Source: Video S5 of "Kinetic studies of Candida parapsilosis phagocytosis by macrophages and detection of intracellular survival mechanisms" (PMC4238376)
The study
The authors use live-cell video microscopy to compare how mouse and human macrophages deal with three yeasts, Candida albicans, C. glabrata and C. parapsilosis, measuring macrophage migration, engulfment and what happens to both cells afterwards.

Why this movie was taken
It is one of a set following single encounters between J774.1 mouse macrophages (the Figure 9 legend says J774.2) and live C. parapsilosis CLIB 214 cells. The fungus carries GFP under a constitutive promoter, so green marks fungal cells; macrophages are unlabelled in green and seen in the grey transmitted-light image. LysoTracker Red, a dye for acidic compartments, was used in the general protocol, but no red is evident in the two frames checked. Single panel, spinning-disk confocal, 40× oil objective, 37°C, 5% CO2, about 3 fungal cells per macrophage. Scale bar 10 µm. The clock at upper right runs from 0 to 528 with no unit; the matching figure uses minutes, but the stated imaging period is 6 h, so the unit is unsure.

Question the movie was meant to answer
What happens to the fungal cell and to the macrophage during and after their encounter?

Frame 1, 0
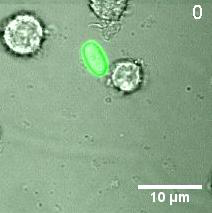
Two living cell types meet here: J774 mouse macrophages, which are professional phagocytes, and a *C. parapsilosis* yeast making GFP from a constitutive promoter. In macrophages generally, receptors such as dectin-1 bind sugars of the fungal wall, actin pushes membrane around the particle, and the resulting phagosome acidifies as it fuses with lysosomes. The yeast may resist by surviving, budding or elongating inside. The experiment asks which side prevails, and what becomes of each cell.

At the start the yeast is free and apparently intact. It is a single oval cell about 6 µm long, with GFP filling its cytoplasm and no obvious bud, so its membrane is probably still holding in the protein. No macrophage membrane surrounds it. One pole lies against or very near a small, rounded, granular cell, but a single frame cannot separate adhesion from chance proximity. The macrophage at the upper edge is the only one with a broad, thin, ruffled protrusion, suggesting active actin-driven membrane, and it points toward the yeast; whether it is sensing it is a guess. The other two cells are compact with short surface projections, and both look small for J774 cells by the scale bar, so they may be poorly spread or unhealthy.

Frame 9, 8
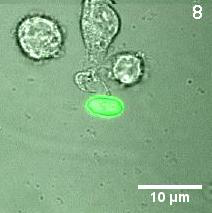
The upper macrophage is now actively pursuing the yeast but has not captured it. Its body has advanced into view and lengthened toward the fungus, behind a thin front that ruffles, pulls back and reaches out again. This front touches or nearly touches the yeast at clock 1, loses it by 3, reaches its flank at 5, and at 8 ends in a curled ruffle plus a fine process reaching the wall. Such rapid remodelling probably reflects repeated bursts of actin assembly.

*Candida* yeasts cannot swim, yet this one has turned and shifted about 7 µm, with a brief reversal around clock 5. Pushing, brief tethering or fluid drift could each contribute. It has also left the small rounded cell, so the earlier proximity was not firm adhesion. No membrane cup encloses it, and it remains GFP-filled and unbudded.

The left macrophage crept closer and put out a transient ruffle, so my suggestion that it was unhealthy looks wrong.

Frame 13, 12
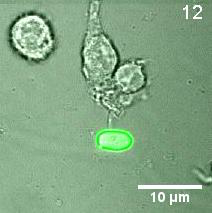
The macrophage keeps chasing the yeast and makes contact again, but still cannot enclose it. Its cell body has moved forward about 5 µm behind the ruffling front, while its rear has drawn out into a narrow tail. This polarity suggests actin assembly at the front and slower, probably myosin-driven retraction behind.

Contact is intermittent. The front misses the yeast at clock 9, meets its near pole at 10 and presses ruffles against its flank at 11, as the yeast turns. By 12 the yeast is about 2 µm beyond the main front, joined only by a fine process. That could be a filopodium holding the wall or a strand left as the ruffle let go; the similar process at 8 did not keep the yeast close. The yeast is displaced mostly ahead of the macrophage, which favours pushing, though flow remains possible. Its GFP is retained; the sharper rim at 12 may be a focus change.

The small rounded cell now abuts the macrophage, and the left one has drifted back, so its earlier approach was not sustained.

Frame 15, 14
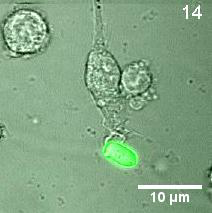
The macrophage now keeps hold of the yeast, or at least stays in touch with it, through three successive frames, but it still does not engulf it. Where only a fine process reached the wall at clock 12, a looped membrane fold a few micrometres wide presses on the yeast's flank at 13. This makes the process more likely a live filopodial contact than a leftover strand.

By 14 the fold has shrunk to a small ruffled loop at the yeast's near end, carried on a tapering extension with fine filopodia splayed beside it. The loop could be the start of a phagocytic cup, but it covers only that end. The cell body advances about 2.5 µm and its tail thins further, consistent with front protrusion and rear contraction. The yeast swings round and moves a similar distance ahead, so the macrophage is probably still pushing a poorly anchored target.

The macrophage slides past the small rounded cell, which stays nearly in place with bleb-like bodies below it. The yeast retains GFP, without a clear bud.

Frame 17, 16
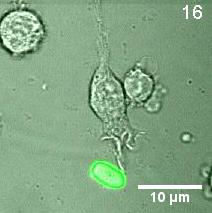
The macrophage loses its close hold on the yeast and stays linked by little more than a single long process. Its small loop did not become a phagocytic cup: by clock 15 it is replaced by a ruffled cluster pressed along the yeast's flank, and by 16 that has broken up into curled folds and fine projections. One process, about 5 µm long, still reaches the wall near one end of the yeast. It is probably a filopodium or narrow membrane fold holding on, though overlap without adhesion is possible. In other work, macrophage filopodia can retract and pull particles in; no pulling is visible here.

The cell body advances about 3 µm, its tail now stretched into faint strands that may be retraction fibres. The yeast rocks one way and back, and moves nearly 4 µm, partly sideways after 15. Pushing alone fits this less well, so recoil or fluid drift may contribute. The small rounded cell shifts about 1 µm the same way, perhaps dragged. The yeast keeps its GFP.

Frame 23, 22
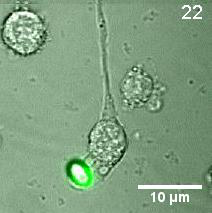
The macrophage turns the chase into a capture attempt, drawing the yeast back against its front for the first time. The single long process does not hold: by clock 17 it is gone, but curled folds reach the yeast's flank at 18 and broaden into a ruffled pad by 20. Between 20 and 21 the yeast swings round and moves about 5 µm back toward the cell body, with ruffled membrane at one end. Pushing cannot explain this reversal, so actomyosin retraction of attached membrane is likely.

By 22 the ruffle has collapsed and the yeast sits against the front flank, looking shorter and out of focus, so it is probably tilted or lifted. Its dark rim is probably this focus change, not a phagosome; engulfment is unproven. GFP remains.

Clear vacuoles about 1 µm wide appear near the front from 19, possibly macropinosomes formed by closing ruffles. The body advances about 7 µm, leaves the small rounded cell behind, and trails a long, still-attached tail.

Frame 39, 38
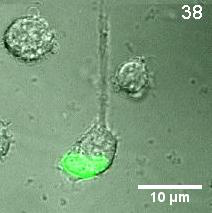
The macrophage has captured the yeast and now appears to have fully engulfed it. By clock 25 the fungus lies inside the macrophage's front, with the cell's outline running around it and the granular cytoplasm packed behind. Uptake therefore took three clock units or fewer, far quicker than the chase. Membrane probably zippered around the wall as actin drove it forward, though a single plane cannot prove that the phagosome has sealed.

The macrophage then nearly stops advancing. Its front ruffles shrink to short projections, while the long tail stays attached, so actin activity has probably subsided at the front without rear release.

The yeast keeps strong GFP, so it has not visibly lysed, but this does not prove viability or show whether its compartment is acidic. Its signal now spans about 7 µm, and at 33 a smaller lobe adjoins the main oval. This could be an early bud, but tilt, focus or glare could also explain it, and the lobe is not distinct at 38.

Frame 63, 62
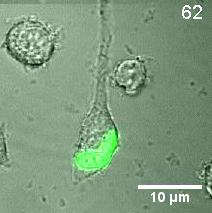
The engulfed yeast is alive and budding inside the macrophage. From clock 42 a lobe projects from one end of the oval cell, and it lengthens steadily to about 5 µm by 62, with a notch at its base clearest at 58. Sustained growth makes tilt or glare unlikely, so the lobe at 33 was probably the early bud. No second yeast is seen entering. Strong GFP fills both parts, suggesting continued cytoplasm and protein production, but separation of mother and daughter is not shown.

The bud follows the macrophage's side, bending the pair, probably because the host cortex and packed cytoplasm confine it. The macrophage narrows and lengthens backward, its tail base thickening as granular cytoplasm extends into it, while a small thin protrusion forms ahead of the yeast. It therefore remains active but has not stopped fungal growth; whether the phagosome acidified is unknown. This pace suits yeast budding if the clock counts minutes.

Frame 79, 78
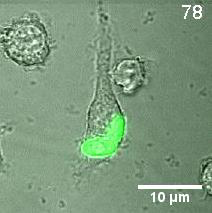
The macrophage begins to back up with its fungal cargo, while the yeast's bud holds its size. The front withdraws about 2 µm, mostly after clock 73, leaving faint strands ahead of the yeast that may be retraction fibres. Granular cytoplasm fills the tail base, which widens until it touches or nearly touches the small rounded cell. The host may be reversing its polarity, with actin activity and contraction redistributed toward the tail. Elastic recoil of that anchored tail is an alternative.

The bud is still about 5 µm long, now close to its mother's length, so its growth has slowed or stopped. It may be nearing full size, with division to follow, or the phagosome may be limiting it. The inner notch remains, but the pair stays joined in outline. Round bodies about 1 µm wide appear intermittently in the mother, clearest at 75, and are probably vacuoles passing through focus. Both fungal parts keep strong GFP, so there is no sign of lysis.

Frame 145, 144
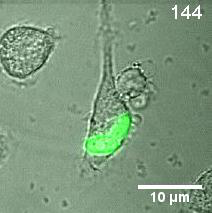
The macrophage and its fungal cargo settle into a stalemate. The host's retreat at clock 78 was not a lasting reversal of polarity: by 90 it has pushed a narrow, flexible protrusion about 5 µm ahead of the yeast, and it keeps one of similar length, repeatedly remodelled, until about 139, then draws it back to a short lip by 144. Actin probably still drives bursts of extension, but the body barely moves, perhaps because the tail remains anchored. Small side projections beside the bud at 111 and 144 also show live membrane.

The yeast adds almost no length and starts no second bud. The pair still spans about 9 µm and its visible area stays flat, with a notch but no visible separation, and only its bend varies slightly. It may have finished this bud and be dividing unseen, or phagosomal stress or confinement may have stalled it. Retained GFP argues against lysis but cannot distinguish these.

The small rounded cell now presses on the macrophage's flank and carries a persistent bleb-like body about 2–3 µm wide, perhaps a sign of poor health; it has not been engulfed.

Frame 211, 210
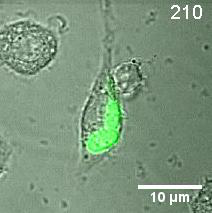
The yeast breaks the stalemate: its daughter resumes growth inside the macrophage, so the arrest at clock 144 was temporary. A dim point emerges from the daughter's far end by about 159 and becomes a tapered, GFP-filled extension by 177. It extends the fungus's end-to-end span from about 9 to 12 µm by 199, then slows. Growth at this pole probably makes a narrow new bud or the start of a pseudohypha, a chain of elongated cells that stay attached, which *C. parapsilosis* forms in other settings (PMC9241547). A GFP-filled tubule of the phagosome is a less likely alternative. The tip's dimming from 199 may reflect thinness or tilt out of focus.

The fungus grows toward the tail base, and the daughter swings into line with the macrophage's long axis, so the host's shape probably guides it. The host's outline remains continuous, with no visible rupture, and only thin protrusions persist at its front. The small rounded cell no longer shows its bleb-like body, but stays beside the growing tip.

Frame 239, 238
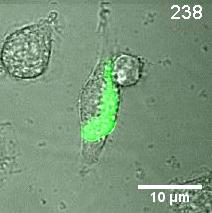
The fungus keeps lengthening its new extension and seems to fill it further. Its end-to-end span grows by roughly 1–1.5 µm from about 12 µm, a slow but steady gain, and by clock 224 the extension carries strong GFP almost to its tip; by 238 it looks wider. Cytoplasm probably entered a growing outgrowth, though tilting into focus would also brighten it. A stable, lengthening process makes a phagosome tubule less likely, without separating a narrow bud from a pseudohypha.

The macrophage moves forward slightly until 224, then backs up about 2 µm after 229, carrying the fungus and leaving a thin membrane ahead of it. The small rounded cell shifts with it, so the two cells are probably attached. The host's tail fades to thin strands, with a clump left farther back, suggesting that this anchor is breaking down or being remodelled. Tail contraction may pull the body backward. The host outline still encloses the fungus, with no visible rupture or escape.

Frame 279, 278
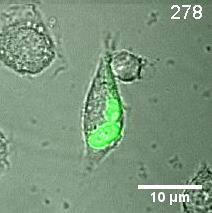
The fungus remains enclosed and intact, now looking like a short chain of attached cells. Where the outlines sharpen, at clock 251 and 278, a constriction with a dimmer line separates the oval mother from her daughter. This could be a septum, but separation is not shown. The extension still tapers from the daughter into the host's tail base, and the total span gains at most about 1 µm, so growth is slow. This arrangement fits an early pseudohypha, though successive buds remain possible.

The extension's GFP falls by 251, recovers by 265 and falls again by 278 as focus changes, so the filling and widening I inferred at 238 may have been mostly optical.

The macrophage draws in its tail: the clump behind it comes several micrometres closer, mostly after 251, while the body does not follow it backward. The old anchor has therefore probably released. The host tapers around the fungus without visible rupture. Nearby, the left macrophage spreads a thin ruffled margin by 278, so it is active.

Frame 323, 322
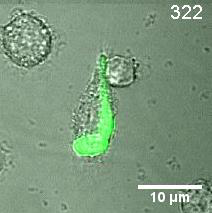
The fungus keeps elongating inside the macrophage and now reaches from its front edge into its tail. The span increases by roughly 1 µm, to about 15–16 µm: the mother end advances about 1 µm while the far tip ends nearly where it began, beside the small rounded cell. By clock 322 the extension is a narrow, blunt-ended tube with GFP to its tip. Its brightness varied with focus on the way, but this shape favours real growth over the purely optical filling I suspected at 278. The mother-daughter constriction recurs at 293 and 315, so the two compartments probably remain attached, as in an early pseudohypha.

The host thins and shortens the membrane ahead of the mother in stages: a thin sheet is still there at 304 and 315, but by 322 almost no cytoplasm is left in front. Short spikes still project from its sides at 315. Its rough, poorly defined edge at 322 accompanies a focus change, so it does not establish lysis. Whether membrane still covers both fungal ends is uncertain. The left macrophage loses its spread margin and rounds up, so that spreading was brief.

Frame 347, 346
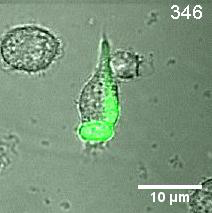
The macrophage backs up again, carrying the fungus tail-first rather than expelling it. Mother and far tip shift together by about 2 µm, mostly between clock 326 and 334 and again after 342, so the span stays near 15 µm and there is no measurable growth. The tip now passes beyond the small rounded cell, which moves only about 1 µm. Contraction of the remaining tail attachment probably pulls the body back, leaving a pointed lip and then a short ruffled tuft ahead of the mother.

The host's edge is smooth and continuous again at 330 and 346, so its roughness at 322 was a focus effect, not lysis. A thin point of host membrane appears to extend past the fungal tip, supporting enclosure there, though one plane cannot prove it.

The mother now lies across the host's front at a sharper angle to her daughter, with a notch between them. Her septum may be complete, but the cells remain joined or closely pressed. The extension's dimming again follows focus, so it does not indicate GFP loss.

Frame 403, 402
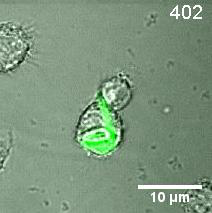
The macrophage contracts and rounds up, and appears to fold the fungal chain inside itself. Its rear draws toward a nearly stationary front, fastest between clock 346 and 365, shortening the cell from about 17 to 10 µm; the tail anchor pulling it backward has probably let go. The small rounded cell is carried about 5 µm with the rear, which strengthens the case that the two are attached.

The mother swings inward by 365, and by 393 lies as an oval inside a hook formed by the daughter and extension. Traced around the bend, these still measure roughly 13 µm, so the fungus has probably bent rather than shrunk, though tilt may contribute. In other work, macrophages fold *C. albicans* hyphae at septa using actomyosin, sometimes damaging them; something similar may act at the mother-daughter junction here. Whether the mother has separated is unclear.

GFP persists, so neither folding nor containment has visibly lysed the fungus. The host's outline stays largely smooth, but membrane over the fungal tip remains unproven.

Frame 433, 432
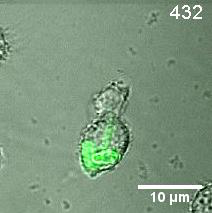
The macrophage resumes moving forward while its fungal cargo is packed more tightly inside it. Its front advances about 3 µm and ends in a short point by clock 432, so rounding up was a pause rather than loss of motility. The host also closes around its rear. The fungal tip, which jutted out beside the small rounded cell at 402, lies within the host outline from about 417, making full enclosure more likely, although a single plane cannot prove it.

The two oval fungal cells swing from lying parallel to roughly a right angle, mostly after 412. They probably pivot at a flexible or already separated junction as the host cortex and cytoplasm push on them. The dimmed extension now seems to lead toward the inner oval, so calling that oval the mother at 402 is uncertain. The dimming is probably tilt or defocus, since both ovals keep strong GFP, and no growth is measurable.

The small rounded cell follows about 1.5 µm and becomes angular by 427, probably stretched by the pull or spreading again.

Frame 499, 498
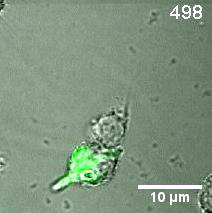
The fungus now pushes stiff tubes out of the macrophage's outline without visibly bursting it. By about clock 440 the extension juts past the host's rear again, which weakens the full enclosure I favoured at 432. From 454 a second tube, about 1 µm wide, appears at the front, and the two then alternate. The front one reaches about 4 µm at 476, when the rear one is hidden; the rear one stands out by a similar length at 482–489, then recedes at 497–498 as the front one juts out again. Their tips stay about 12–12.5 µm apart, so they probably belong to one linked filament that the host's cortex and contractions slide or pivot. Two oval cells also remain inside beside it, and no front tube was visible at 432. The fungus has therefore probably grown, unless unfolding brought hidden length into view.

A thin membrane sleeve may still cover the tips; true escape is unproven. The host keeps its granular body, advances about 3 µm and becomes angular, probably strained by its cargo. It still tows the small rounded cell, whose tail is stretched. The inner oval loses GFP in its centre from about 484, perhaps through vacuolation or tilt, so damage cannot be assumed.

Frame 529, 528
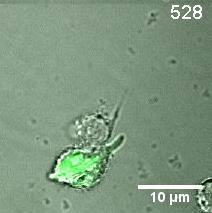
The fungus behaves like a skewer that the macrophage can neither fold nor fully contain. Between clock 498 and 508 its rear tube slides out about 4 µm as the front one shrinks. Between 516 and 517 both tips jump about 3 µm forward together, so the front tube stands out by about 4 µm; by 525–528 the rear is again the longer. The tips stay about 13 µm apart, and at 508 the tube runs straight into the host, which strongly favours one linked filament over separate outgrowths. It is not perfectly stiff, since the rear tube curves at 527–528. The two oval cells hardly shift during the jump, so the filament probably slides past them and may be detached. Its tips are only 0.5–1 µm farther apart than in the previous interval, so growth here is slow at most and could be a change of tilt.

Host cortical contraction probably drives the sliding; from 518 the macrophage also advances about 2 µm, towing the small rounded cell. Its outline closes around the filament without visible rupture, but membrane over the tips is unproven. The dark centre of the inner oval persists, favouring a vacuole over tilt. GFP remains in the fungal bodies; tube dimming follows focus. At 528 the macrophage is still motile and granular, and the fungus is neither visibly destroyed nor released.

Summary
A motile J774 macrophage chases, swallows and carries a *C. parapsilosis* yeast that keeps growing inside it. From clock 0 to 20, ruffles and fine processes touch and lose the poorly anchored yeast, which the macrophage probably pushes ahead. At 20–21 attached membrane apparently pulls it back, and by 25 the yeast lies inside the host outline, presumably through actin-driven phagocytosis. The yeast buds from about 33–42 to 70, then pauses. By about 159 the daughter sends out a narrow extension that lengthens fairly steadily, giving an early pseudohypha-like chain about 15–16 µm long by 322.

The host repeatedly protrudes and backs up on a long tail, which appears to lose its hold in stages. It contracts between 346 and 402 and folds or reorients the chain, but the fold does not last. From about 440 tubes jut beyond its outline and, by 528, behave like one linked, sliding filament about 13 µm long. The host still moves and has not visibly collapsed. Fungal GFP persists, although the tubes are dim.

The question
The movie answers partly. It clearly shows that the fungus is engulfed (clock 22–38) and then grows inside the host (42–70 and about 159–322), so it survived uptake. Growth after 346 is probable but not measured: two oval cells and a 13 µm filament lie side by side at the end, more than the mother and daughter with extension seen at 346, yet overlap hides their lengths. The authors describe this movie as a failed attempt to fold the growing fungus that ends in rupture of the host. The failed fold and the tubes breaching the outline fit that. Host collapse is not visible, however: to the last frame (529), when the front tube juts out again, the macrophage keeps its dark edge and granular cytoplasm. In the companion movie S8, a ruptured host turns suddenly into a pale ghost around its fungus. Local membrane damage around the tubes remains possible, and a single plane cannot show whether the phagosome sealed or membrane still covers the tips. No acidity signal was evident, and the clock's unit is unsure. One encounter cannot give a typical outcome.

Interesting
First, fungal growth pauses from about 75 to 155, then resumes as a narrower extension. This could reflect adaptation to phagosomal stress or a normal interval between buds. I am confident of the pause, not its cause. Compare growth outside and inside macrophages, with stress-gene and septum reporters.

Second, the mother-daughter junction may act as a hinge and then fail. The mother swings alongside the daughter by 365, and at 516–517 the filament slides about 3 µm in one clock step while the oval cells hardly move, so it may have come free. In other work macrophages fold *C. albicans* hyphae at septa and sometimes break them (PMC8053999). This is tentative. Wall staining in three dimensions, with and without myosin inhibition, would test it.

Third, the small rounded cell follows the macrophage from about 238 and is towed to 528, yet is not visibly engulfed. Attachment is likely; its cause and that cell's health are unknown. It might be adhesion, incomplete division or stalled clearance of a dying cell. Membrane, midbody and death markers could distinguish these.

